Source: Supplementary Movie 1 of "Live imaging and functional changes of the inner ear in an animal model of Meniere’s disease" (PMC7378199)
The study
The authors cauterize the left endolymphatic sac of guinea pigs, later give desmopressin (a vasopressin type 2 receptor agonist), and examine inner ear structure, balance and hearing.

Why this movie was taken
To view the inside of the cochlea in a living, anaesthetised Hartley guinea pig given desmopressin (50 µg/kg into the jugular vein) 1 week after cautery. It is a single greyscale panel of optical coherence tomography (OCT), label-free, a cross-section taken through the intact bony wall after opening the bulla; brighter means more light reflected by tissue, and fluid spaces look dark. The study images mid-modiolar sections and measures the apical turn; in such views it identifies the otic capsule, Reissner's membrane, organ of Corti and lateral wall, but nothing is labelled in the frames seen. Resolution is about 12 µm axially and 17 µm laterally. No clock or scale bar is visible; the frame interval, total duration and moment of infusion within the movie are not stated.

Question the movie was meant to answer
Does the internal structure of the cochlea change over time after desmopressin, and if so, where and how?

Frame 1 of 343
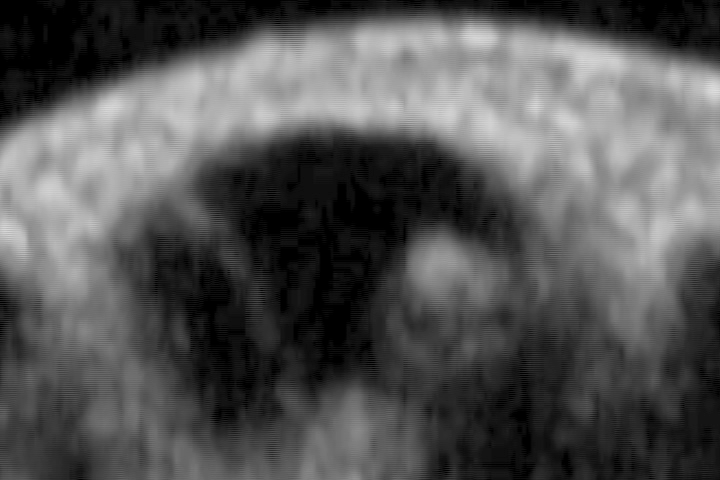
The cochlea keeps two fluids apart: potassium-rich endolymph in scala media, bathing the hair-cell bundles, and perilymph in the scalae on either side. The stria vascularis in the lateral wall secretes potassium and sustains the endocochlear potential, while the endolymphatic sac is thought to help regulate endolymph volume. Cautery has damaged that sac, so the experiment asks whether desmopressin, acting through V2 receptors that in kidney raise cAMP and insert aquaporin-2, can shift fluid into endolymph. Reissner's membrane, only two cell layers thick and compliant, should bow into scala vestibuli if endolymph expands.

Here the otic capsule forms a thick, scattering arch over the clear fluid of what is probably the apical turn. The faint oblique strand is most likely Reissner's membrane, running from the lateral wall toward the limbus near the modiolus. The rounded, reflective mound opposite is probably the organ of Corti; in the guinea pig apex, lipid-laden Hensen cells would make it scatter strongly. The dark wedge between them would then be scala media. The membrane looks nearly straight, with no obvious bulge into scala vestibuli, so marked hydrops is not evident at this starting point. Whether desmopressin has already been infused cannot be told.

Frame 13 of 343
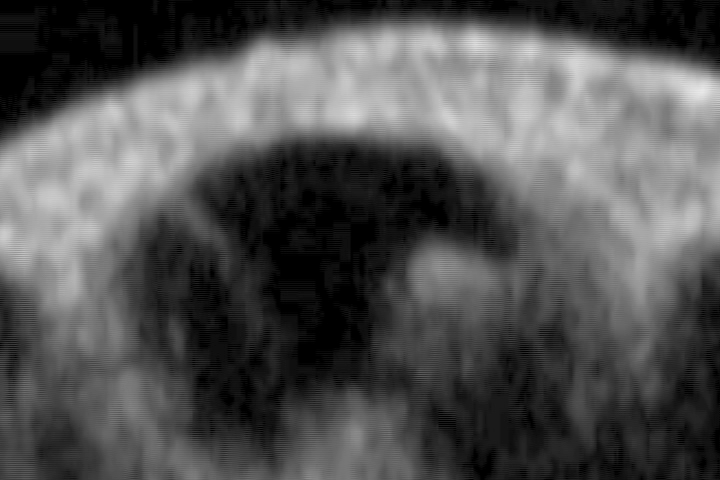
The cochlear partition holds its resting shape over this interval, with no resolvable shift of fluid between endolymph and perilymph. The capsule's inner surface and the probable organ of Corti both sit slightly deeper than before, by about the same amount. The bone and its contents have therefore moved together, as they would if the head or bulla settled slightly.

The probable Reissner's membrane keeps its attachment beneath the capsule and its oblique course. Its lower part has become fainter and lies marginally closer to the presumed scala vestibuli. That offset is roughly what the downward drift of an oblique sheet would produce, and the visibility of the strand fluctuates between frames, so it is not evidence of endolymph expansion. The changed speckle in the bone suggests the section plane also moved a little.

If desmopressin is already circulating, it has not yet distended scala media detectably. V2-driven water transport would probably build up gradually, so a sustained bow of the membrane relative to the capsule would be the convincing sign.

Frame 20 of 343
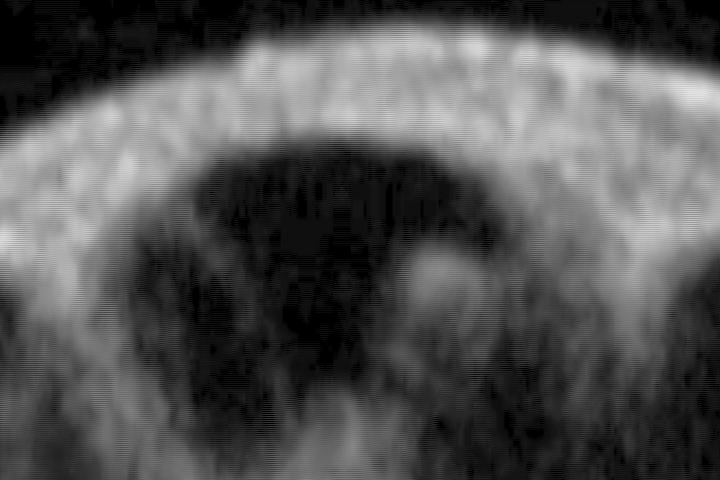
The endolymph and perilymph compartments keep their proportions: nothing here indicates net water entry into scala media. The probable Reissner's membrane becomes traceable partway through the interval as a nearly straight oblique strand from beneath the capsule down toward the presumed limbus, then fades again by now without a sustained shift toward scala vestibuli. Extra endolymph should instead push this compliant sheet into a lasting curve.

The probable organ of Corti stays at the same place relative to the bone. Its crest looks flat, briefly notched, then more domed, but Hensen and other supporting cells are unlikely to remodel and revert this quickly. The bone speckle changes as well, so breathing or pulse has probably carried slightly different slices of the tissue through the beam. The passing dimming affects bone and soft tissue alike and does not indicate a fluid change.

If V2 receptors are already activated, any resulting water transport remains too small or too slow to resolve here.

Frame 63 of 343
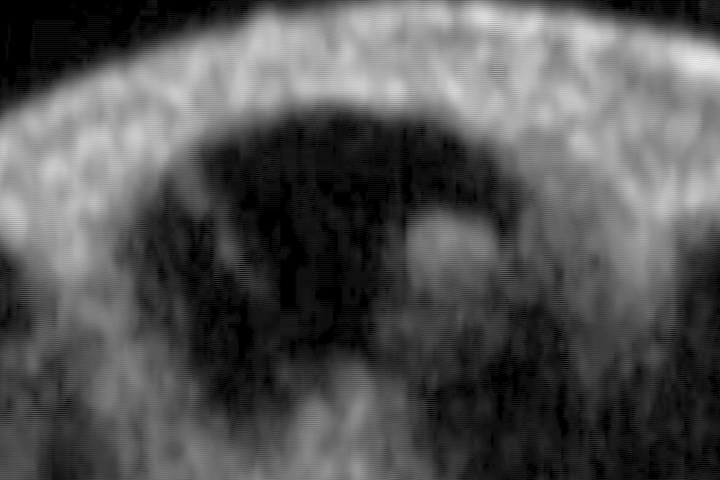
The endolymph volume still appears steady: the whole cochlea has moved, but the partition within it has not bowed. The otic capsule, probable organ of Corti and presumed modiolar tissue sink slightly until about frame 50. They then all rise together by about frame 61, by roughly a third of the distance between the capsule and the organ of Corti's crest. Fluid gain would displace compliant Reissner's membrane against fixed bone, so movement of the head, bulla or probe explains this better than a drug effect.

Once the capsule's rise is discounted, the probable Reissner's membrane keeps nearly its earlier angle and attachment. It is now clearer near the lateral wall and remains fairly straight, without a clear displacement toward scala vestibuli; its lower end is too faint to exclude a slight bend. The probable organ of Corti looks pointed, then broad and flat-topped. Because its outline has already varied in both directions, a shifted slice through the supporting cells is likelier than swelling.

Any V2-driven water transport under way has therefore not yet produced resolvable hydrops.

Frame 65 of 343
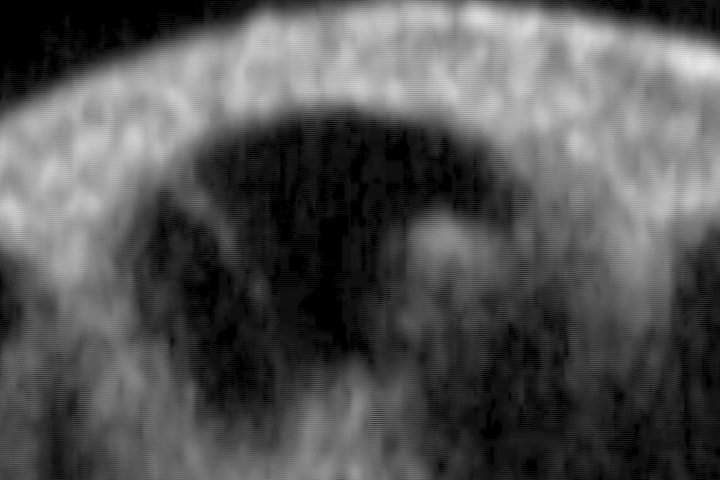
Endolymph volume shows no resolvable change over these two frames, and the capsule has stopped drifting, so any bowing should be easier to judge. The probable Reissner's membrane keeps its attachment beneath the capsule and can now be followed slightly further toward the presumed limbus. Its upper part curves slightly, but it looked straight one frame earlier, and the curve is convex toward the presumed scala media. Hydrops should push it the other way, into scala vestibuli.

The probable organ of Corti loses its broad, flat top: the side facing the modiolus stays reflective as a rounded peak, while the shoulder toward the lateral wall fades. Its crest stays at about the same depth, so the whole organ has not been displaced. This quick reversal supports the earlier view that the flat top was not swelling of the supporting cells. A slightly different slice, or fluctuating scatter from Hensen cells, probably explains it.

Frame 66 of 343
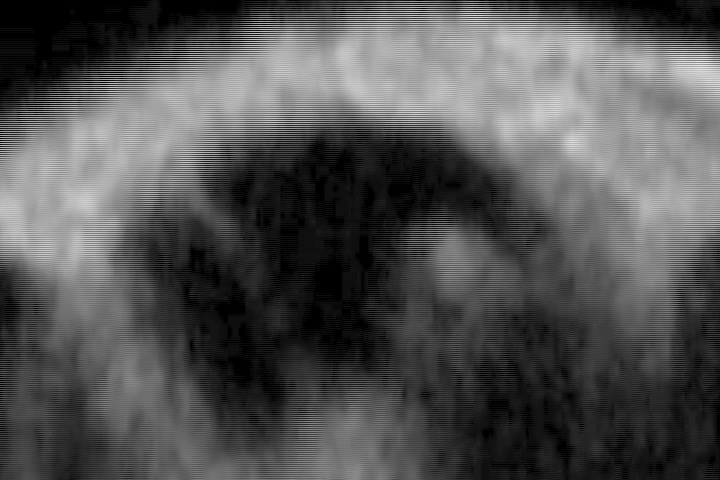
The cochlea has been displaced as a whole, and endolymph volume shows no resolvable change. Within this single step, the otic capsule's inner surface, the crest of the probable organ of Corti and the attachment of the probable Reissner's membrane all shift deeper together. Their edges are doubled because two video fields from different positions are interleaved, so exact offsets and membrane curvature cannot be trusted here.

Water entering scala media would move the compliant membrane against stationary bone, and would not carry the bone with it. A breath, a settling of the head or bulla, or a jump between recorded scans is a likelier cause, and the altered bone speckle suggests that the slice changed too.

The membrane's upper part still runs obliquely from beneath the capsule, while its lower part is lost in the blur. The reflective peak of the probable organ of Corti now lies slightly nearer the lateral wall, again probably a different slice and not remodelled supporting cells. The next stable frames must show whether the membrane's angle to the capsule has changed.

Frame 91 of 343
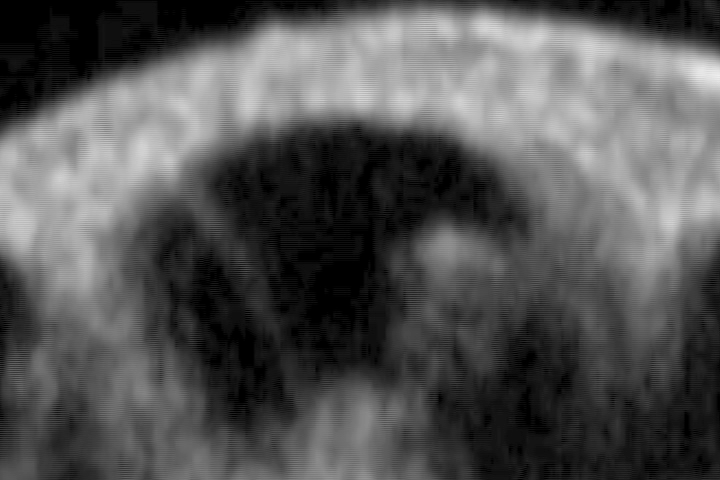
The endolymph volume holds steady while the cochlea swings and settles, and no hydrops develops in this interval. After the jump the otic capsule rises again until about frame 74, back to about its depth before the jump, then sinks slowly by roughly an eighth of its distance from the organ of Corti's crest. Its internal pattern of reflections matches the one before the jump, so nearly the same slice is being sampled. Against that bone, the probable Reissner's membrane keeps its attachment and oblique course. It can now be followed almost to the presumed limbus and is nearly straight, which makes a large bend in its previously hidden lower part unlikely. A membrane that stays put while the bone rises and sinks shows that these movements alone do not shift it.

The strand still fades and returns while the bone pattern is stable, so its flicker probably owes more to weak scattering from two thin cell layers than to the slice shifts I stressed earlier. The crest of the probable organ of Corti varies slightly in outline without lasting displacement, giving no sign of supporting-cell swelling. If desmopressin is acting, net water entry remains below what membrane position can reveal.

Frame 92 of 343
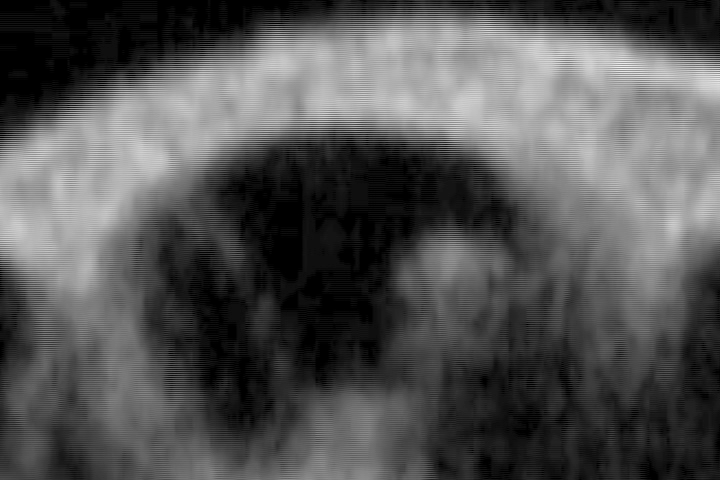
The cochlea has again shifted as a whole, and endolymph volume shows no resolvable change. In this single step the otic capsule's inner surface and the crest of the probable organ of Corti both move deeper by a similar amount. Edges are again doubled by two interleaved positions, so fine offsets cannot be trusted. Water entering scala media would not carry its bony wall along.

The probable Reissner's membrane keeps its oblique upper course, though its lower part breaks up. Its depth cannot be compared with that of the capsule while two positions are mixed. The probable organ of Corti looks broader and flatter, which has reversed before and more likely reflects a new slice than swollen supporting cells.

The similar jump at frame 66 was undone in depth within about eight frames, leaving only a small sideways offset, so a brief movement such as a breath or head shift could explain both. A gap between recordings is also possible. The membrane's shape against the bone once the view steadies will matter most.

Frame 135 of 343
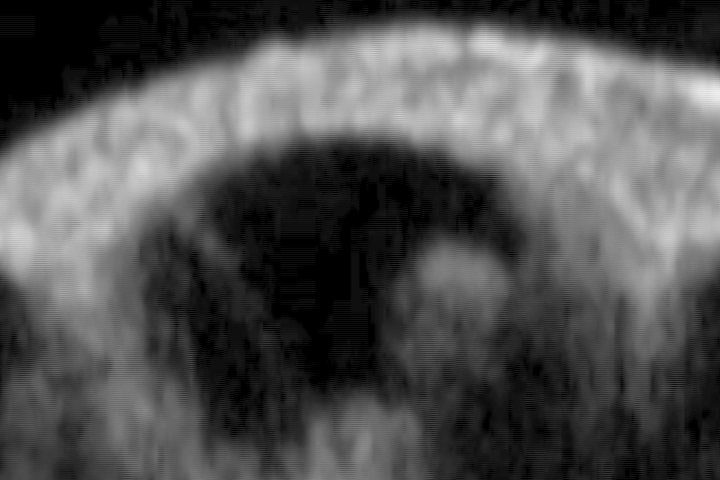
The endolymph now probably begins to gain volume, slowly. From about frame 100 the probable Reissner's membrane drifts toward the presumed scala vestibuli relative to the bone. By now it has moved at mid-height by roughly a fifth of the width of the clear perilymph space behind it. Its upper and lower parts move the same way, so the sheet stays oblique and nearly straight and does not yet bulge. Single frames hide so slow a change, because the strand flickers: it is clearest near frame 106, faint by 113 and partly traceable again afterward.

The otic capsule sinks slowly over the same frames, carrying the probable organ of Corti. This does not explain the offset, which remains after the shared movement is removed. The bone's internal pattern stays recognisable, the crest keeps its distance from the capsule and the presumed limbus stays in place. A gradual tilt of the slice remains a weaker alternative.

The probable organ of Corti settles into a compact, reflective cap, and its loss of the broad outline again argues against swollen supporting cells. In live mice, OCT found no change in this membrane's position over time in controls, but outward bowing in hydrops [PMC8602199]. Nothing here reports V2 receptors, so a drug effect is an inference.

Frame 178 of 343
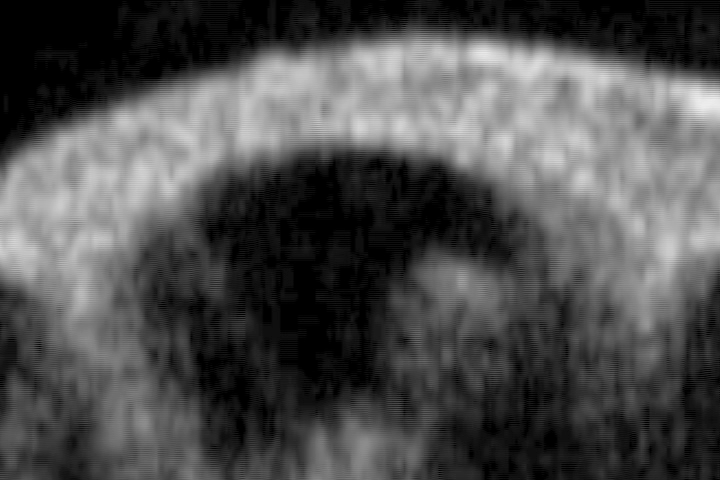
The endolymph is probably still gaining volume. From frame 135 to about 157 the otic capsule drifts gradually deeper, carrying the probable organ of Corti by a similar amount, then nearly stops. The probable Reissner's membrane moves further than that shared drift explains, toward the presumed scala vestibuli, and most clearly in its upper part. Since the opening frames its mid-height has shifted by about a quarter of the width of the clear perilymph space. The frames around 30 to 55 make a useful comparison: the cochlea then lay at a similar depth with a similar bone pattern, yet the membrane lay closer to the organ of Corti.

The membrane remains nearly straight, as at frame 171, so the change is a displacement of the whole sheet and there is no bulge yet. The bone looks grainier in the last frames, but its internal pattern persists, so an abrupt new slice is unlikely. By now the strand has broken into faint patches near its frame 171 course.

The organ of Corti's sloping crest fits its earlier fluctuations better than cell swelling, and its distance from the capsule is kept. V2-driven water entry would produce such a slow offset, but this movie does not show the receptor's part in it.

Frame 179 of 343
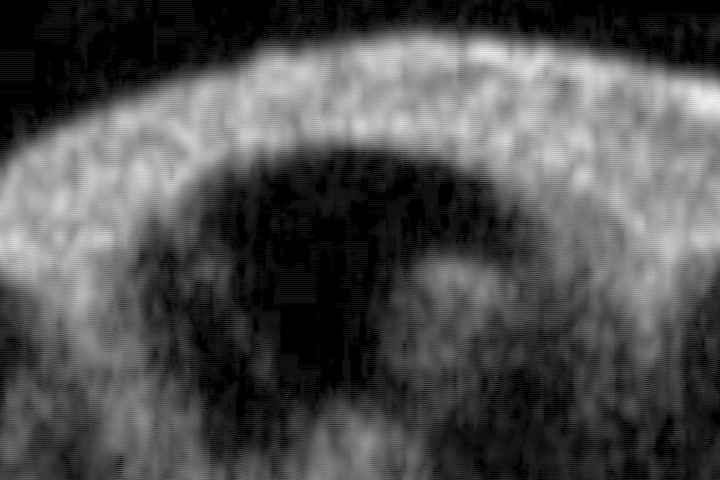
Endolymph volume shows no further resolvable change over this single step. The capsule's inner surface and bone pattern stay almost the same, and the probable Reissner's membrane reappears as a beaded oblique strand, now traceable further toward the presumed limbus. Its patches lie close to their course one frame earlier and form a nearly straight line, without a bulge into scala vestibuli. The displacement that has built up since about frame 100 is therefore neither enlarged nor reversed.

The probable organ of Corti regains a rounded crest in place of the sloping one, with its top at about the same depth. Supporting cells could hardly swell or remodel within one frame, so fluctuating scatter, probably from lipid-rich Hensen cells, or a small shift in the slice is likelier. Displacement that lasts while the bone pattern is constant is what endolymph gain predicts, and this frame fits that.

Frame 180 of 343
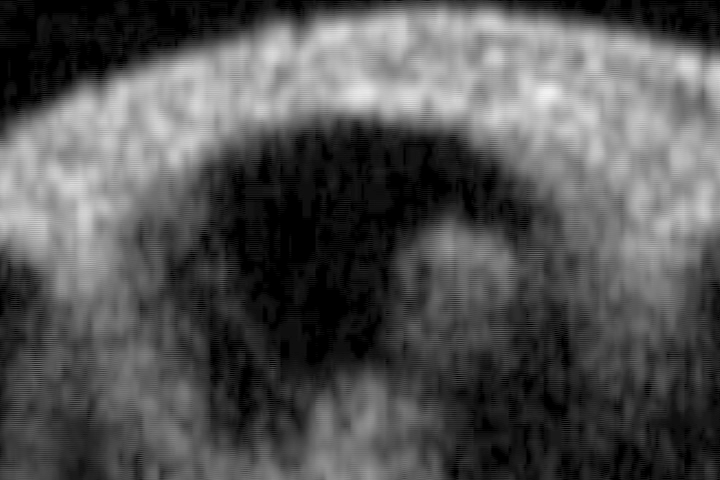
The membrane lies abruptly further toward the presumed scala vestibuli, so endolymph may have gained considerably, but this one step cannot separate that from a new slice. The otic capsule, the probable organ of Corti and the presumed modiolar tissue all rise together by more than a quarter of the capsule's distance from the organ of Corti's crest. The bone's internal pattern is replaced, so this is probably repositioning, head movement or a gap in recording, during which slow changes would go unseen.

The lower part of the probable Reissner's membrane is still a faint oblique strand. Relative to the bone it has moved by about a third of the original width of the clear perilymph space, in the direction hydrops would push it and added to the slow shift before the step. The capsule, the crest of the organ of Corti and the presumed limbus keep their spacing, so the offset is specific to the membrane. Its upper part is no longer distinct.

Diffuse scatter now partly fills the corner beneath the capsule near the membrane's attachment. It may be spiral ligament or other lateral wall tissue entering the slice, or displaced membrane lying close to that tissue, because fluid would look dark. The organ of Corti's slightly broader, peaked crest fits its earlier fluctuations.

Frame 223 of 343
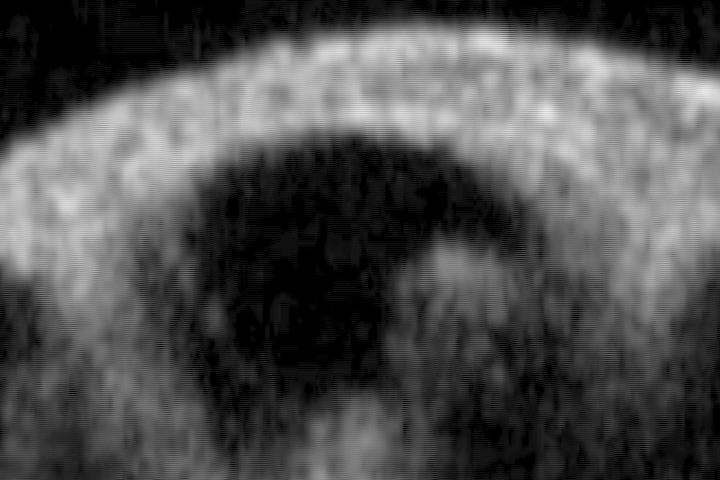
The endolymph has probably gained further volume, because the partition now looks bowed. From about frame 194 the otic capsule drifts slowly deeper with the probable organ of Corti, while its bone pattern stays recognisable, so the slice is fairly constant. Relative to that bone, the lower part of the probable Reissner's membrane moves closer to the presumed scala vestibuli. The upper border of the dark endolymph space moves the same way. Instead of the earlier straight line, this border descends steeply from beneath the capsule and curves in toward the presumed limbus, convex toward scala vestibuli.

The strand fades and returns throughout, and single frames show only isolated patches; by now the clearest lies at mid-height. The curve is therefore visible mainly as the persistent edge of the dark space over many frames. Its upper stretch is steep, so it lies nearly along the beam and would send back little light.

The scatter beneath the capsule persists, consistent with lateral wall tissue in this slice or with membrane lying against it. The organ of Corti's crest changes only within its earlier flicker and keeps its distance from the bone, giving no sign of supporting-cell swelling. The offset across frame 180 could partly be a new slice, but the drift since then is not easily explained that way.

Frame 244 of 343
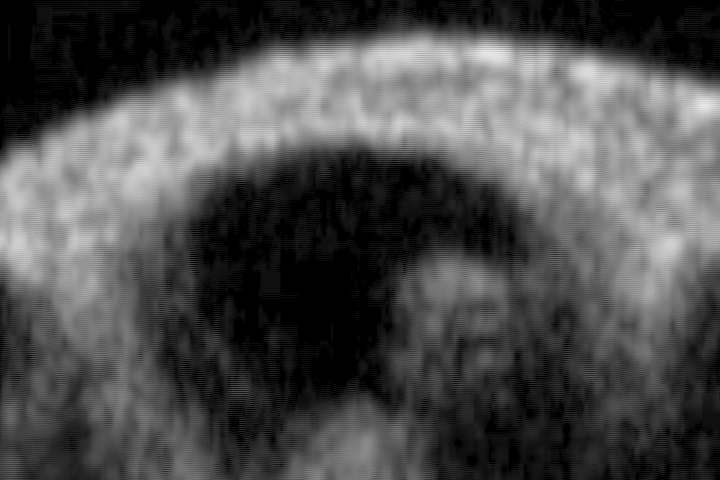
The endolymph shows little further gain, but the partition stays displaced. The otic capsule holds its depth until about frame 239, then sinks within a frame or two with the probable organ of Corti and, somewhat less clearly, the presumed modiolar tissue. This is another shift of the whole cochlea that fluid entry would not cause. The bone pattern also changes somewhat, so the slice has probably moved. The cochlea now lies about as deep as just before frame 180 and its bone pattern partly resembles that view again, yet the membrane has not gone back. That makes it harder to blame the displacement on slice position alone.

The upper patches of the probable Reissner's membrane fade almost at once. By now only a faint lower trace remains, running toward the presumed limbus close to where its course would lie after sinking with the bone. Above it, the edge of the dark endolymph space still bows toward the presumed scala vestibuli, with scatter filling the corner behind it.

The probable organ of Corti looks more rounded, with dim pockets beneath its crest. These might be fluid spaces such as the tunnel of Corti, but speckle near the resolution limit is as likely, and its height relative to bone is unchanged.

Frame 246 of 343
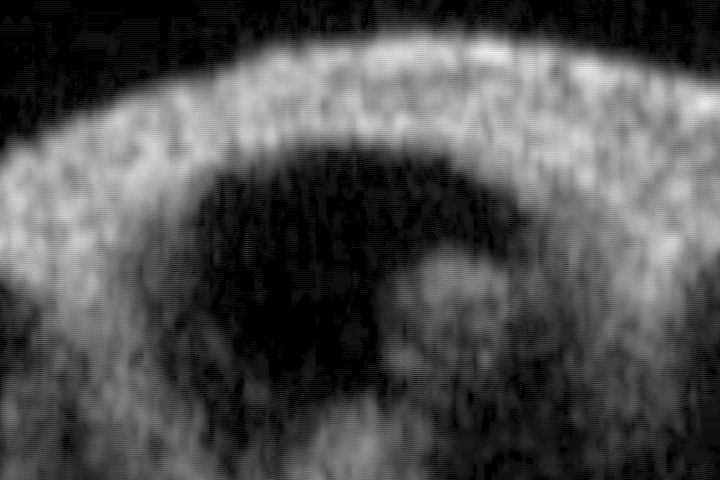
Endolymph volume shows no resolvable change over these two frames, and the whole-cochlea sinking that preceded them has paused. The otic capsule keeps its depth and internal pattern, so almost the same slice is being sampled; the brief dimming at frame 245 affects bone and soft tissue alike because alternate lines drop out, and says nothing about fluid.

Against that steady bone, the lower trace of the probable Reissner's membrane is slightly clearer and continues in faint patches toward the presumed limbus. It stays on nearly the same displaced course. Its upper part is still lost, but the border of the dark endolymph space keeps its bowed outline, so the earlier gain persists without growing.

The probable organ of Corti keeps its crest height, while the dim pockets beneath it largely fill in. A real tunnel of Corti should persist in an unchanged slice, so this favours fluctuating speckle over the fluid spaces I considered at frame 244. If V2-driven water entry continues, it is too slow to show here.

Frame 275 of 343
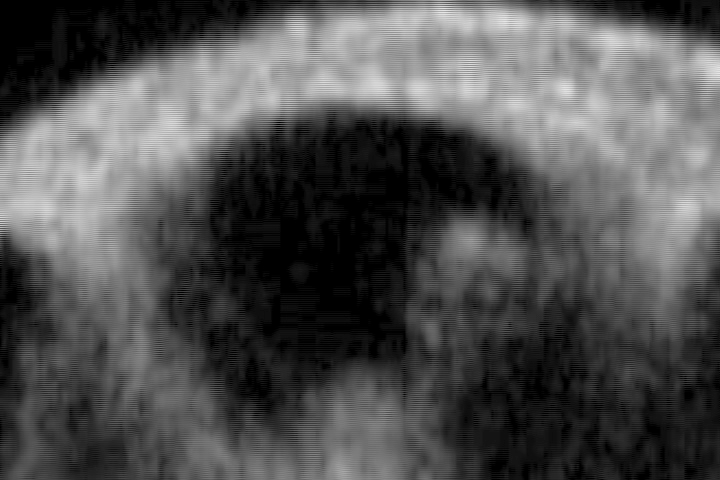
The endolymph space expands a little more, although Reissner's membrane itself is almost invisible. Relative to the bone, the border of the dark space on the side of the presumed scala vestibuli creeps outward at mid-height by roughly a sixth of the original perilymph width. The faint lower trace of the probable membrane, where visible, moves the same way. The border stays convex, as endolymph gain predicts.

The cochlea keeps its depth until about frame 261, lurches sideways at frame 262, then rises progressively from about frame 265. The otic capsule, the probable organ of Corti and the presumed modiolar tissue move together, and the bone pattern is only partly preserved by the end. Tissue or probe movement explains this better than water entry, but the changed slice could account for some of the border's shift.

Rupture could mix endolymph with perilymph, but loss of the strand is not evidence for it, since two thin cell layers have repeatedly faded and returned and the border of the dark space remains continuous.

The organ of Corti's crest narrows to a peak while its height relative to the bone is kept, so supporting-cell swelling is unlikely. Dim pockets beneath it reappear in the shifted slice, again too close to speckle size to identify as the tunnel of Corti.

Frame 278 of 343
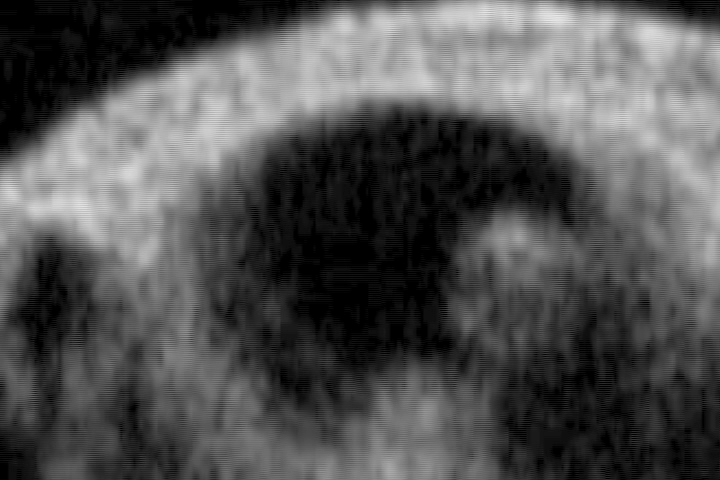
The whole cochlea lurches in this interval, and the endolymph space keeps its enlarged outline without a clear further gain. In frame 276 the cochlea lies deeper and displaced sideways, although that frame is dimmed and interleaved. It then jumps to a much shallower position, and by now has returned close to its starting depth with a net sideways offset. The otic capsule, the probable organ of Corti and the presumed modiolar tissue share that offset. Head movement, probe adjustment or an edit in the recording explains such reversals far better than V2-driven water transport, which could not swing the bone back and forth.

The gap between the capsule and the organ of Corti's crest is essentially preserved in the clear views. Its crest becomes a compact cap and then a rounded peak again, too quickly for supporting-cell swelling. The probable Reissner's membrane survives only as doubtful faint patches, but the border of the dark endolymph space stays bowed toward the presumed scala vestibuli, close to where it lay before the lurch. More of a dark pocket beneath the capsule, already present at the edge earlier, is now in view and is not a newly formed fluid space.

